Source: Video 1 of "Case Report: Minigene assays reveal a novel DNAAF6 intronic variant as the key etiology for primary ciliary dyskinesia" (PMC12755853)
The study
The authors examine a Chinese family with primary ciliary dyskinesia, an inherited disorder of motile cilia, in which a small intronic deletion in the X-linked gene DNAAF6 (c.515+3_515+6del) was found. They use sequencing, a minigene splicing test, and light and electron microscopy of sperm.

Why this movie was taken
It is one of a pair of sperm recordings, one from a control subject and one from the 35-year-old male patient carrying the variant. By file order this is probably the control (Supplementary Data 1), but the file has no caption and the frames no label, so this is unsure. Single panel, light microscopy of human sperm; no fluorescent marker is described and the meaning of any colour is not stated. The field of view differs between the first and last frames; whether the stage was moved is not stated. The file has 1084 frames. Frame interval, magnification and scale are not given.

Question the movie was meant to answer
What do the sperm and their flagella do over the recording, and do they move?

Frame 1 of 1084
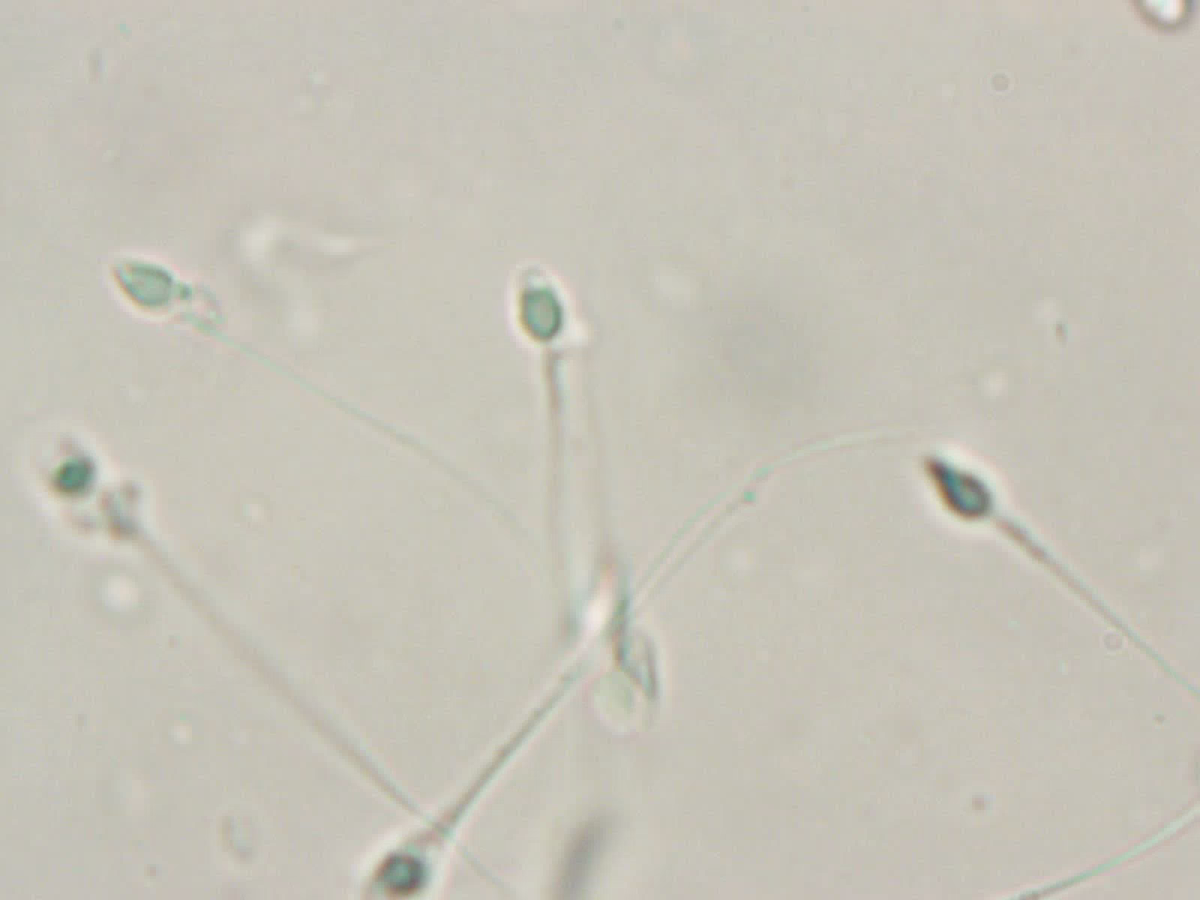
Human sperm are single cells built to swim: a compact head carries the condensed nucleus and acrosome, a midpiece packs mitochondria around the base of the tail, and a long flagellum drives the cell. Inside the flagellum runs the axoneme, nine microtubule doublets around a central pair, and dynein arms use ATP to slide neighbouring doublets so that bends travel toward the tip. From other work, DNAAF6 helps preassemble these dynein arms in the cytoplasm, with HSP90-type chaperones, before they enter the axoneme. Males have one X, so a damaging variant has no second copy to compensate, and arms can be missing from otherwise long tails. The recording tests whether these flagella beat; whether the donor is control or patient is unsure.

Here several sperm have grown long, slender flagella, so gross tail assembly succeeded, though dynein arms are far too small to see. Most tails lie straight or gently curved, which fits stillness but equally a momentary pose. Head form varies: some are oval, one tapers sharply, and two carry irregular material at the neck, probably residual cytoplasm. Two thin strands run side by side near the centre, perhaps crossing tails or one folded back. Motility cannot be judged yet.

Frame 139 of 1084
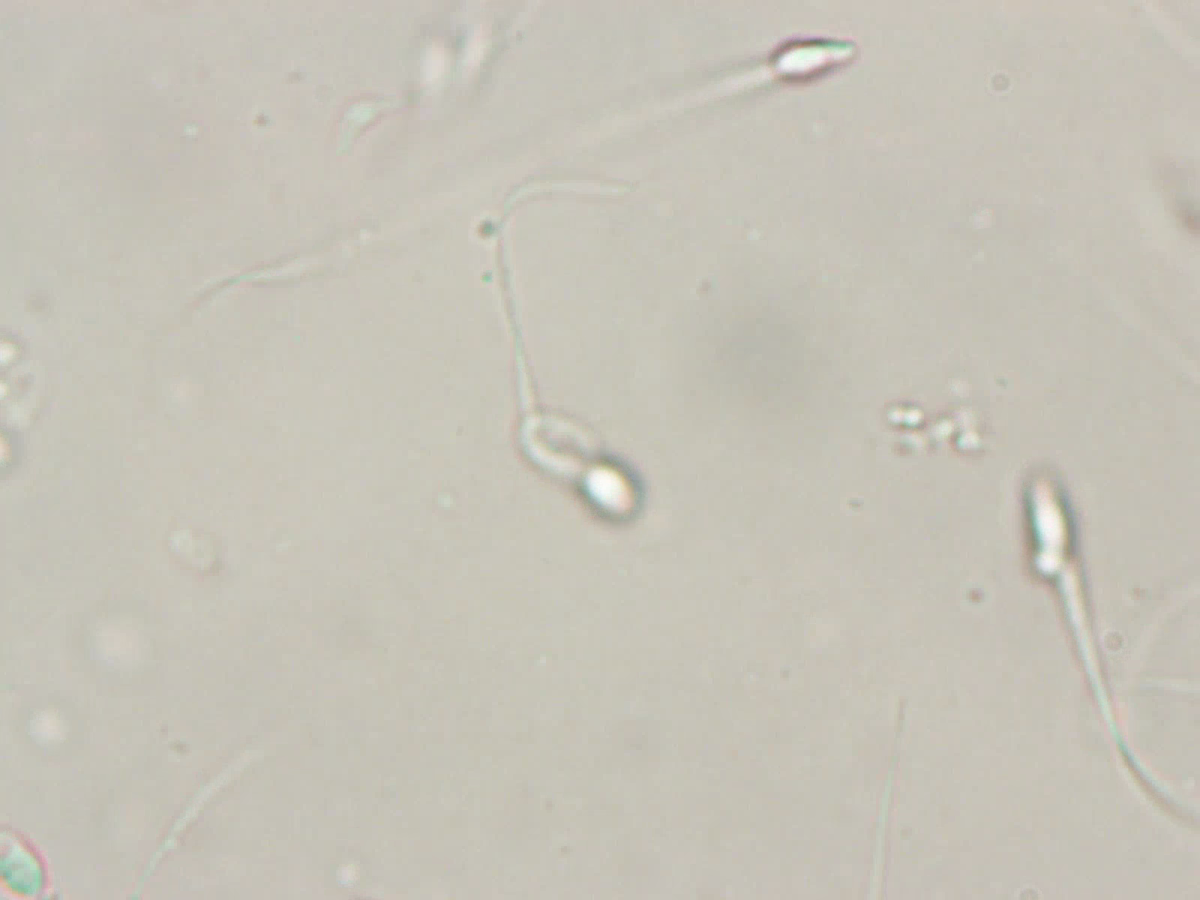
Sperm are already swimming among slower cells that are only carried. One crosses the field on a nearly straight diagonal, head leading, by about two head lengths every two frames (29–43). Another runs the opposite way past it (23–39), and a third comes down from the upper edge with its long tail trailing and leaves below (17–45). The hairpin-tailed, tapered and oval cells shift about ten times less, together with a clump of debris and mostly sideways to their long axes. Fast travel in opposing directions cannot be one current, so in the swimmers dynein arms must be turning ATP into travelling bends, though the beat itself is undersampled.

The hairpin cell keeps its loop near the neck and its distal hook, so it shows no beat. The loop is probably a fixed proximal bend, perhaps around retained cytoplasm. Heads brighten with focus, not from an acrosome reaction.

Swimmers this early argue against complete dynein-arm loss; in other work, five tested men with variants in this gene, there called PIH1D3, had static flagella (PMC5309803). That favours the control without naming the donor.

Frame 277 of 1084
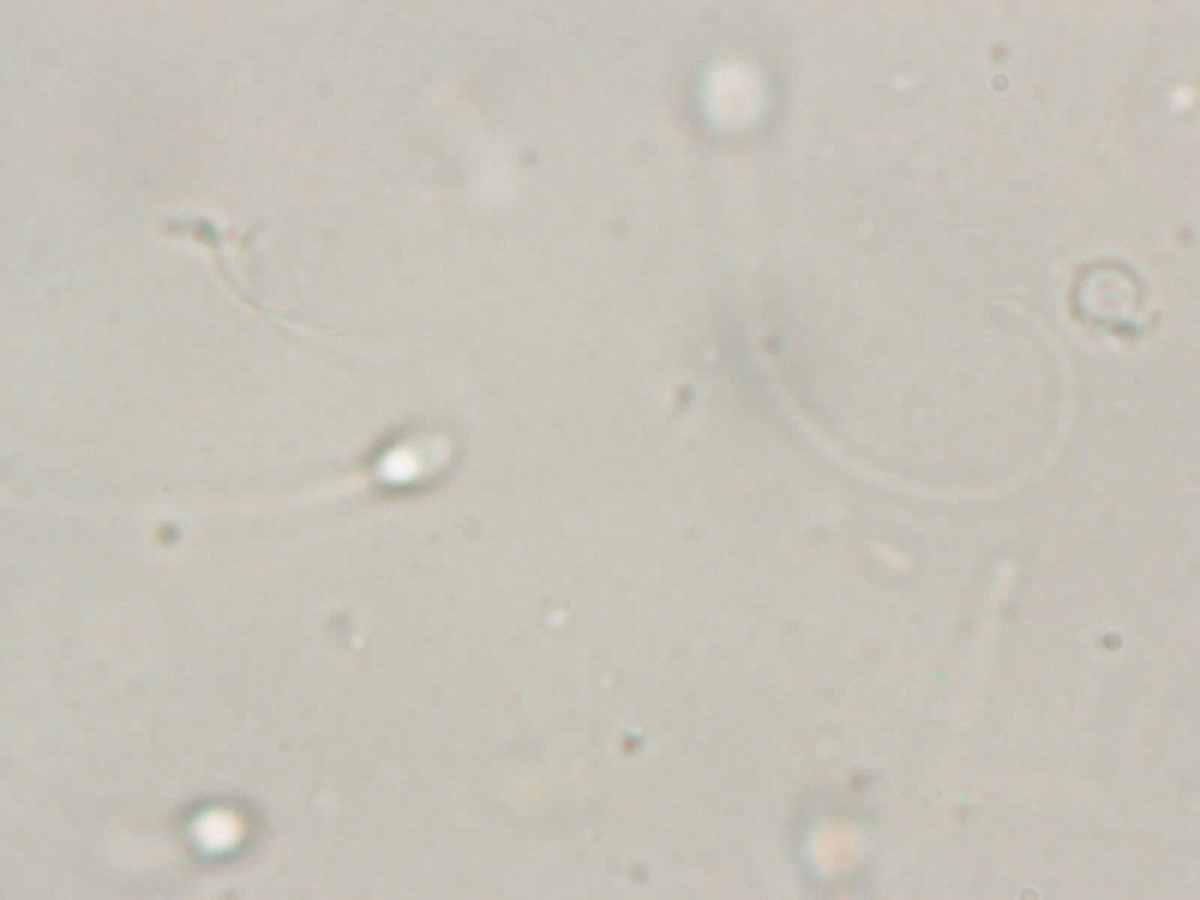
Swimmers keep crossing the field while another group of sperm is carried passively. One runs across from the side and passes the hairpin cell's head (181–189), others come down on different courses, and one climbs steadily from the lower field, past the oval sperm's head and out at the upper edge (261–271), advancing about two head lengths every two frames with its tail trailing. The hairpin cell and its two neighbours keep roughly their spacing as they drift slowly together, so one shared current cannot explain the swimmers; working dynein arms in those tails can. When focus moves to another layer the drifters blur and different swimmers become sharp, so motile cells occupy more than one depth.

The hairpin loop is still there whenever its focus allows, so it has not been beaten out. The long arched flagellum that has come into view shows intact length and holds its curve, giving no sign of activity. Passive cells also occur in normal semen, so the trio cannot indicate DNAAF6 loss, and the swimmers favour the control reading without proving it.

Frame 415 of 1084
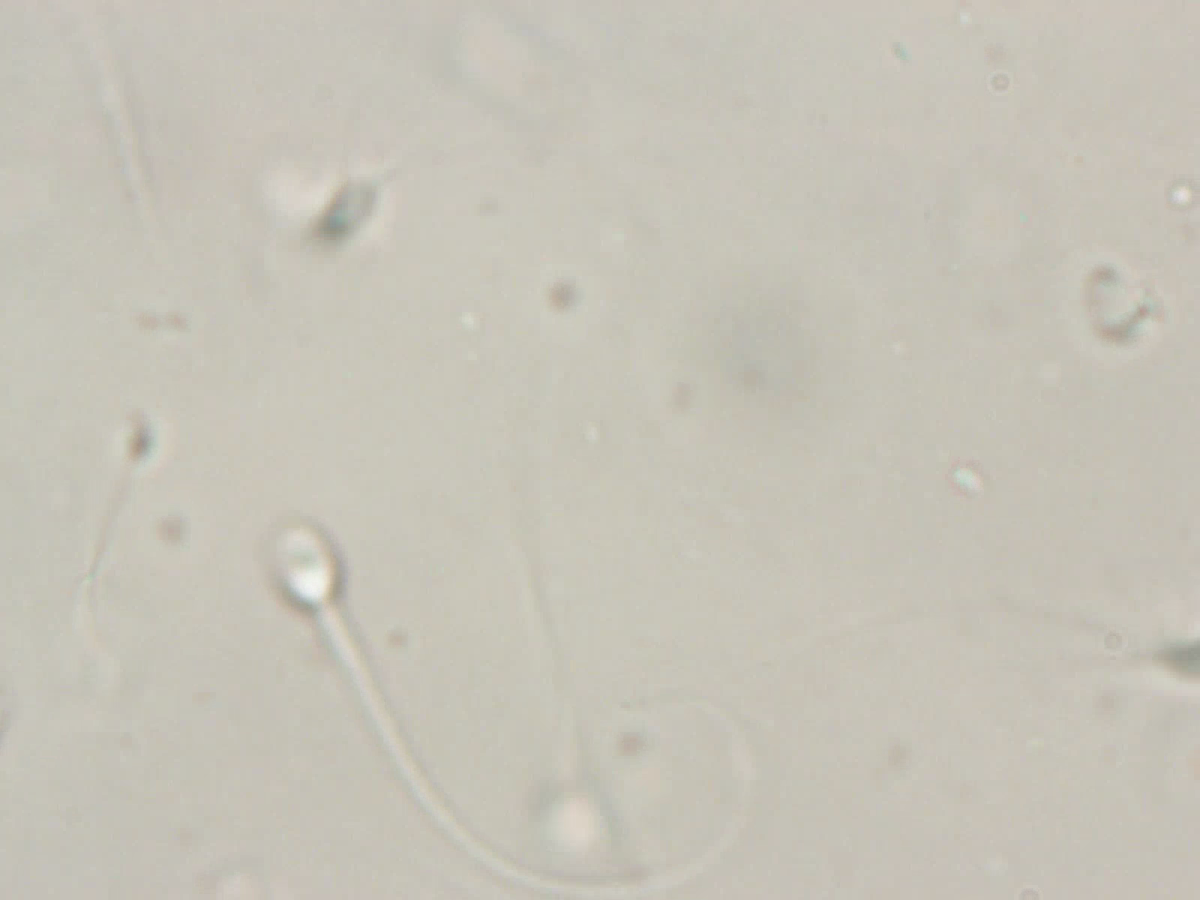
Sperm swim through on several courses while others drift with little or no propulsion of their own. One runs close along the arched sperm's tail, past its head and out (307–319); another crosses from top to bottom (351–359). The clearest travels along the lower field to the far edge (391–415) with its head leading and yawing from side to side, alternately broad and narrow. Such yaw and rolling fit reaction to dynein-driven bends, although the waveform itself is undersampled.

The sperm with the arched flagellum moves partly sideways and tailward rather than leading with its head, so its net travel is probably passive. Its distal hook persists, yet its head swings well aside just after the swimmer has gone by, and later the proximal tail steepens. The swimmer's wake or pivoting in flow could cause this, as could weak bending; the head's alternation between broad and narrow profiles shows rotation or tilting.

The small sperm with neck material also turns markedly but travels less, while a ring-like body nearby stays put. This makes local flow likelier than stage movement for the drifters.

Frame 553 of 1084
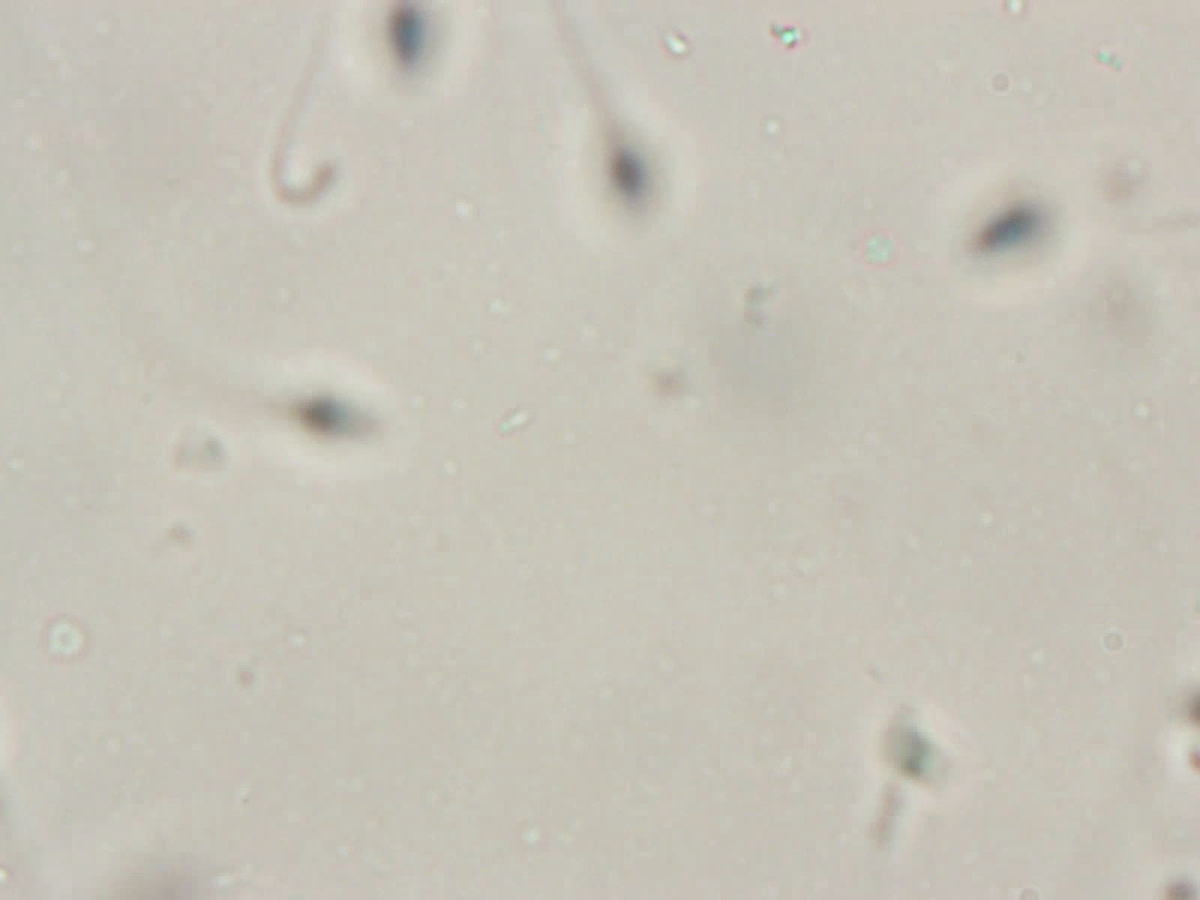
Several sperm now swim on long, traceable courses. One crosses from the lower corner to the far side (423–461), its head leading, yawing and flashing broad then narrow; while it does so another runs the opposite way above it and a third climbs to the upper edge. Later one crosses the upper field in even steps (509–525). Opposed courses among nearly stationary neighbours mean dynein-driven propulsion rather than flow.

Two newcomers move less efficiently. One enters at the upper edge and comes down to the left-hand debris with its head swinging from side to side (527–553). The other enters from below and turns its head and tail in nearly every view, with one pause, gaining little ground. Both are probably beating, the second in bouts.

The arched sperm behaved passively: its proximal tail turned steadily in one direction as its head slid aside, without reversing, until the cell was lost. I would therefore now favour pivoting in flow over the weak bending suggested earlier. Another tail keeps its hooked end while drifting, so that segment is probably not beating either. The mixture favours the control, since immotile sperm are also common in normal semen.

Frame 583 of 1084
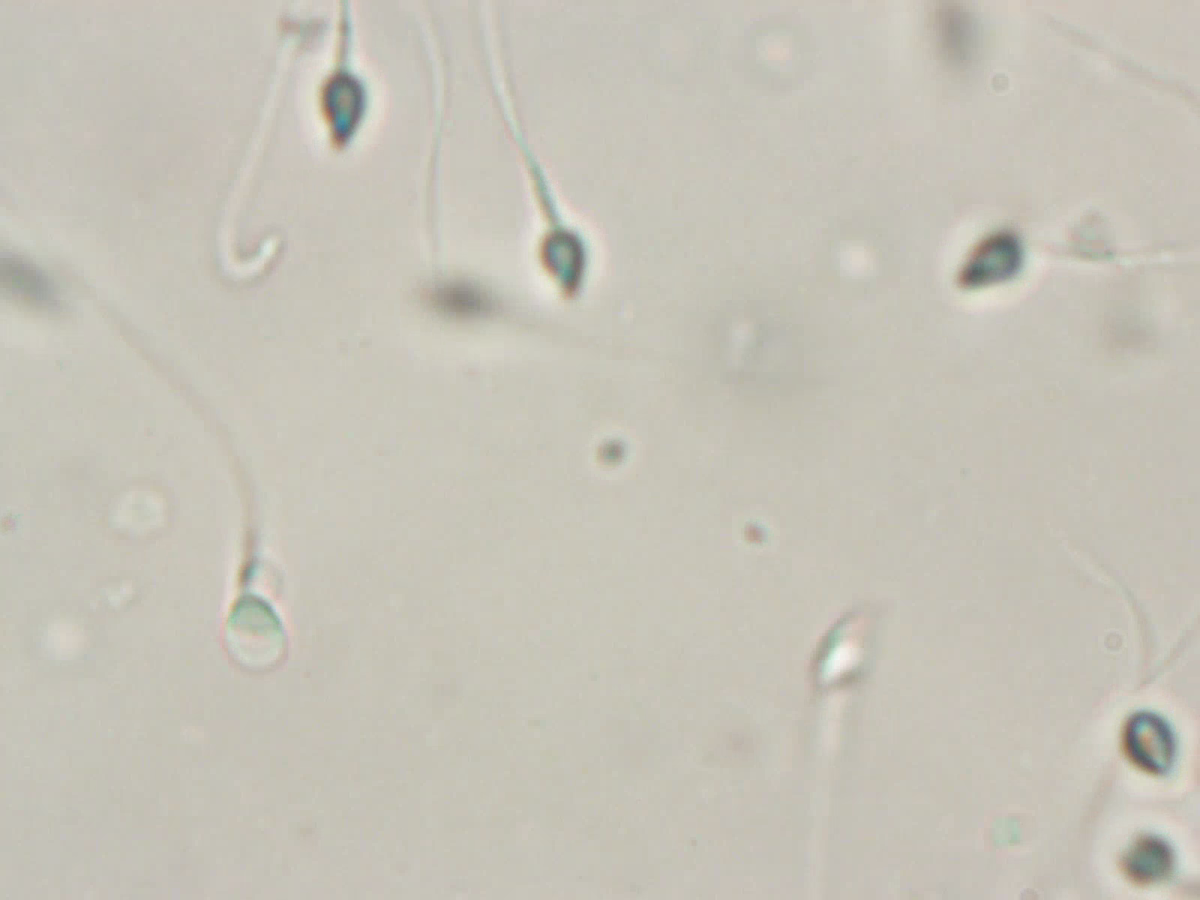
One fast sperm crosses between nearly stationary neighbours while two others beat without getting far. A defocused head runs across the field in long steps on a gently curving path, its head leading and its tail trailing (573–583). Slow local drift would not carry one cell this way, so its dyneins are bending the flagellum, although the waveform is undersampled.

The sperm that came down beside the left-hand debris holds one heading for a few views, swings its head abruptly aside and back (559–565), then slows to a drift, its large oval head and long curved tail coming into focus as the plane shifts. Quick swings between pauses fit bouts of beating better than a current. The lower sperm turns its head and tail from side to side, holds one pose almost unchanged (561–569) while swimmers pass, then swings again; such stops and starts also point to intermittent activity.

The hooked tail drifts unchanged, so it remains probably immotile. A progressive swimmer argues against complete dynein-arm loss throughout the sample and favours the control, without excluding residual motility in the patient.

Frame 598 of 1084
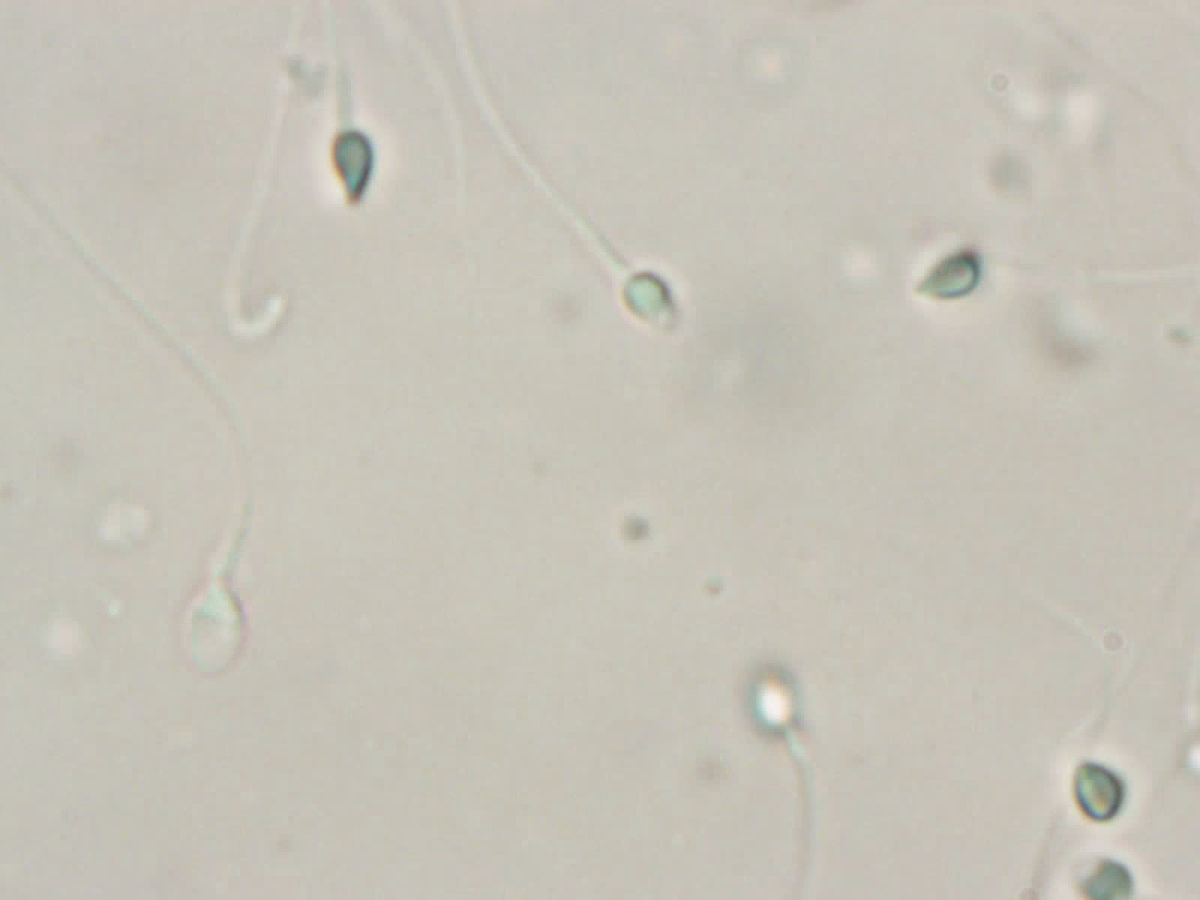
Two sperm swim through in different directions. One enters beside the large-headed sperm at the left and runs diagonally to the lower edge in long, fairly even steps; the other, the swimmer noted earlier, continues out at the left edge. Tails trail behind the heads, and neighbours move only slightly, so one current is a poor explanation. Such sustained progress implies that dynein arms are converting ATP into propagating bends, though the beat itself is not resolved. The first swimmer sharpens when focus shifts and its neighbours blur, so it travels at another depth.

The slow cells differ. The hooked tail drifts unchanged, still probably immotile. The central sperm swings abruptly aside in one step, then nearly stops; a wake, tethering or a brief beat could explain it. The lower one again changes the lie of its head and tail from view to view with little progress, which fits its own intermittent beating. The two progressive swimmers further weaken sample-wide dynein failure and favour the control, without identifying the donor.

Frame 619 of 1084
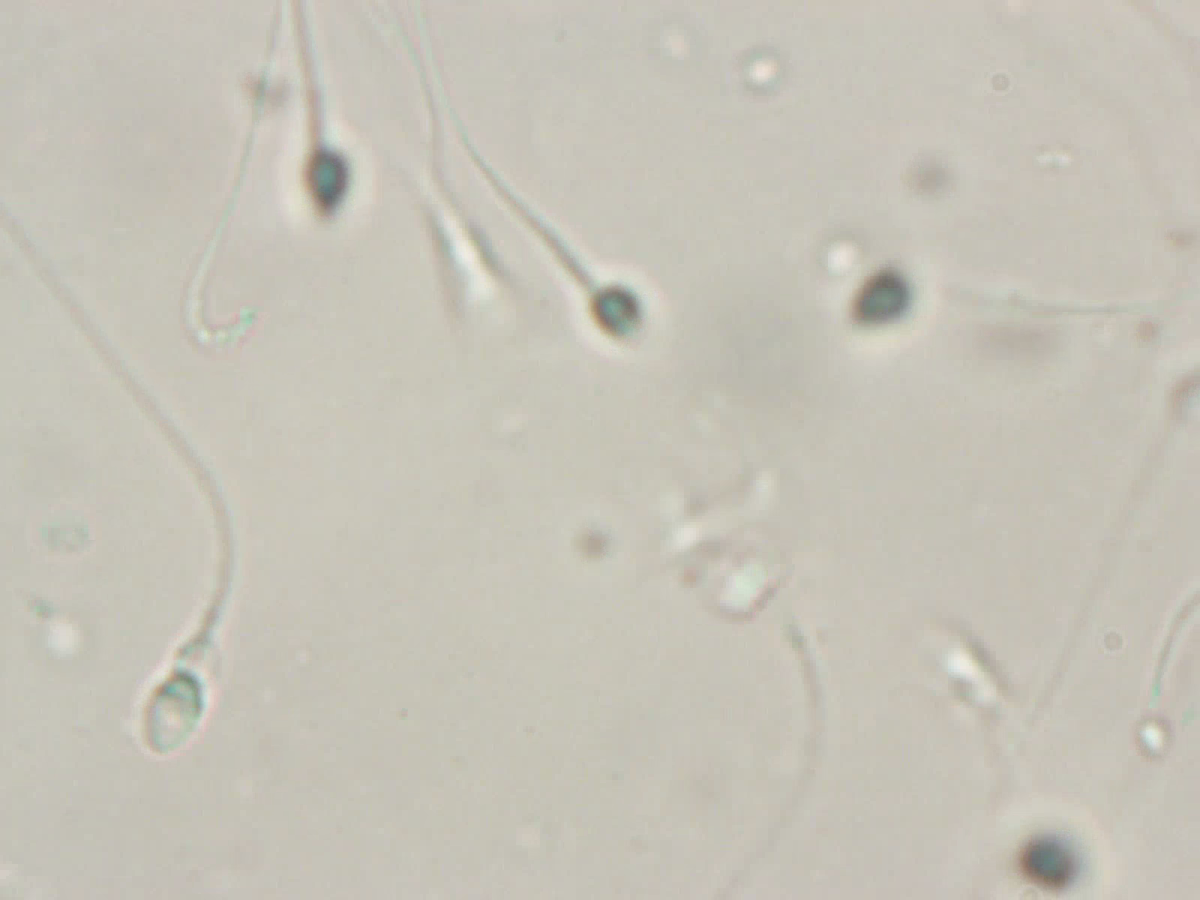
Some of the slow sperm are now probably bending their own flagella. The large-headed sperm at the left throws its head well to one side with a strong bend in its tail, then is back in its usual pose one view later, while its neighbours hardly move. I take it as one cell because its usual place is empty during the swing. Such a quick reversal fits dyneins alternately pulling opposite sides of the axoneme, as known from other work, better than flow; a wake or tethering could contribute. The cell still drifts with its neighbours, so this is motility without progress.

The lower central sperm differs: its tail sways from one side to the other and back as it creeps head-first against the local drift, with setbacks, suggesting weak progressive swimming. This strengthens the earlier suspicion of weak activity.

Other sperm appear and vanish between views, and one probably runs up past the right-hand drifter. The hooked tail still keeps its shape. The donor remains unidentified, but activity in several cells favours the control.

